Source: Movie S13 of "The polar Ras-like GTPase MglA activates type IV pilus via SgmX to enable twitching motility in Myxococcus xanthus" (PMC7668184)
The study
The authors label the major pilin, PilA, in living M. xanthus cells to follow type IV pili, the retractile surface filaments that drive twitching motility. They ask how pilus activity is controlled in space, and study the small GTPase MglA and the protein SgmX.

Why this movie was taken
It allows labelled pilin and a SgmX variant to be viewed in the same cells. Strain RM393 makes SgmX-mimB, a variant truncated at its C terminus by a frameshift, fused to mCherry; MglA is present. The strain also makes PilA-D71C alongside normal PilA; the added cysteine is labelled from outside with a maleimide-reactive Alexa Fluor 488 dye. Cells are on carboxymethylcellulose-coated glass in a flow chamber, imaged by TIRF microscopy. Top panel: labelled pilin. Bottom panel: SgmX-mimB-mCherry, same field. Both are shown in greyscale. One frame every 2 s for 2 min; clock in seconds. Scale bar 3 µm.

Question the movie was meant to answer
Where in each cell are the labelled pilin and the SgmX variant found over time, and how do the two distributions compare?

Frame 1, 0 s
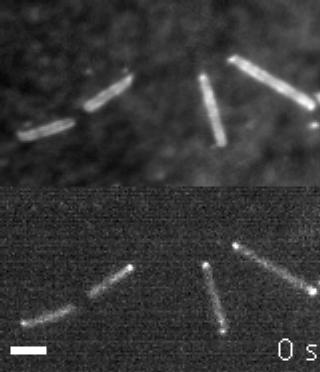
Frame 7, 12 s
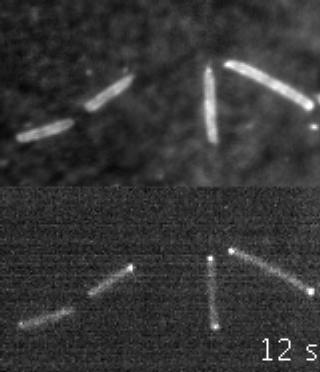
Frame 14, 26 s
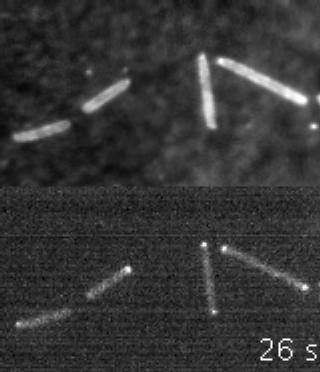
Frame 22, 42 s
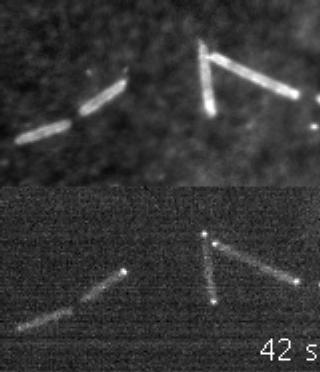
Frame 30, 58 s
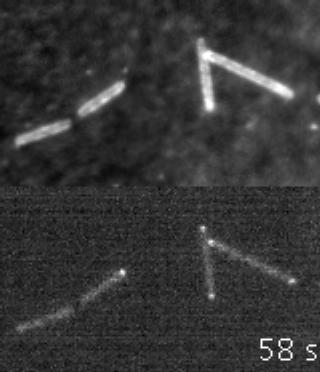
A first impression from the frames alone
Brief pilus candidates arise at both SgmX-mimB-bearing poles of one cell. Frames: the middle cell shows projections at both ends at about 16 s. Its neighbour has them at the front at 2–10 s and at the rear at 30 s and 48–54 s. Both cells keep two SgmX-mimB clusters. Established: pili in wild type normally work at one pole at a time, with MglA and SgmX promoting activity at the leading pole. Inference: pole selection may be relaxed in this variant, with direction set by which end grips rather than by where SgmX-mimB sits. Projections are short, and no matched wild-type SgmX cell is present.

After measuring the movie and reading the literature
Short pili at both ends, already reported
In two bacteria carrying a shortened pole protein at both ends, brief pilus-like projections can be seen at both ends, though the rear ones are near the measuring limit, and the paper already reports two-ended pilus activation in this mutant.

The test that mattered most came out unhelpful, so it goes first. I scored narrow bright residue at each pole and compared it with cell flanks and with a pilB-null cell that cannot make pili. Rounded poles score by themselves: the pilB-null poles passed the flank limit in 57 and 60 of 60 frames, and the poles poor in SgmX-mimB passed it often too. None of 7 rear-pole events in this movie exceeded the pilB-null maximum; 3 of 8 front-pole events did. A blind comparison with matched wild-type cells could not be run because no such movie exists here.

What is seen is this. In magnified frames, 2 of 2 longer cells show brief projections at both ends. The middle cell has thin side-spikes at its lower pole in frames 1-2 and 9-10 and a flared or pointed end at 44-45, with upper-pole projections at 8-9 and 13. The right cell has front spikes at 2, 4, 6, 10 and 12 and corner-like rear bumps at 16, 25, 28-29 and 41. An outline detector agrees for both poles of the middle cell but only for the front of the right cell, so 1 of 2 cells is bipolar by that measure. About half of its polar hits belong to another cell lying beside fixed specks. Both longer cells keep SgmX-mimB at both ends and modest pilin enrichment at all four poles.

The strain repeats it more clearly in the one cell of Movie S12, whose rear pole projects at frames 15-18 and 34-36. MglA-Q82A cells show pili at both ends, the pilB-null cell shows none by eye, and the wild-type cells followed in S1 and S2 show one pole at a time in the frames viewed.

Relaxed pole choice is therefore likely, about 80%, for the three cells seen. That SgmX position causes it, and that the projections are pili, is inference here. It is also the paper's own conclusion, drawn from this movie and S12, with focus counts in Fig. 4D. The supplementary pages opened add only blots and colony assays.

The reader's further idea, that grip rather than SgmX sets direction, cannot be judged: one cell moves toward its brighter pole, the other toward its slightly dimmer one. A tug-of-war between poles was already proposed for other bipolarly piliated mutants (PMC7519303). Nothing new of weight remains.

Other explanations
1. Pole-edge wobble or noise: about 20% for the S13 rear events of the right cell, less for the others. For: a check. Against: outline detector gave no hits in S9 at 0.35 and 0.45 versus middle-cell hits at both ends, and thin side-spikes visible at the middle lower pole in frames 1-2 and 9-10. S9 is displayed saturated and resampled, so neither S9 result is strong.
2. Specks and neighbour glow: explains about 21 outline hits at the second cell and probably frames 51-61 at the middle lower pole; does not explain frames 9-10 there.
3. Ordinary pole switching as in wild type (S2): about 5%. Both cells kept two foci; net movement +4.1 and +3.1 µm toward the upper poles, with only -0.4 µm late drift in the right cell.
4. Direction set by grip, not SgmX amount: cannot tell. 1 of 2 cells moved toward its brighter pole, 1 of 2 toward its slightly dimmer; correlations 0.09 and 0.16.

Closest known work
PMC7668184 (source, opened): same strain, movie and conclusion; individual events not listed.
PMC7519303 (opened, passages): bipolar pili 0% in wild type, 37% in mglB deletion, 34% in MglA-Q82A by electron microscopy; Frz-independent reversals read as a tug-of-war whose winning pole leads. Same idea as the direction inference; different mutants, no SgmX-mimB.
PMC11580455 (opened, passages): SgmX N-terminal repeats activate, three C-terminal ones bind MglA; consistent.
PMC10653833 (search listing only).
Left as new: only frame-level timing in two cells, with no conclusion beyond the paper.

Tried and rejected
Narrow-residue pole score: fails to discriminate, since pilB-null and SgmX-poor poles exceed the flank limit; it also overturns my earlier use of the SgmX-poor ends as a clean internal control. Cut-off 0.25: too many flank hits. Arc score at right front: neighbour in range; some right-rear scores in frames 1-10 include an object at the image edge. Second cell's lower-pole track slipped: its ratios and movement dropped. Automated S12 counts: merged and clipped cells, 19 cell-frames. S5 counts: crowded. Bleaching trends: display normalised.

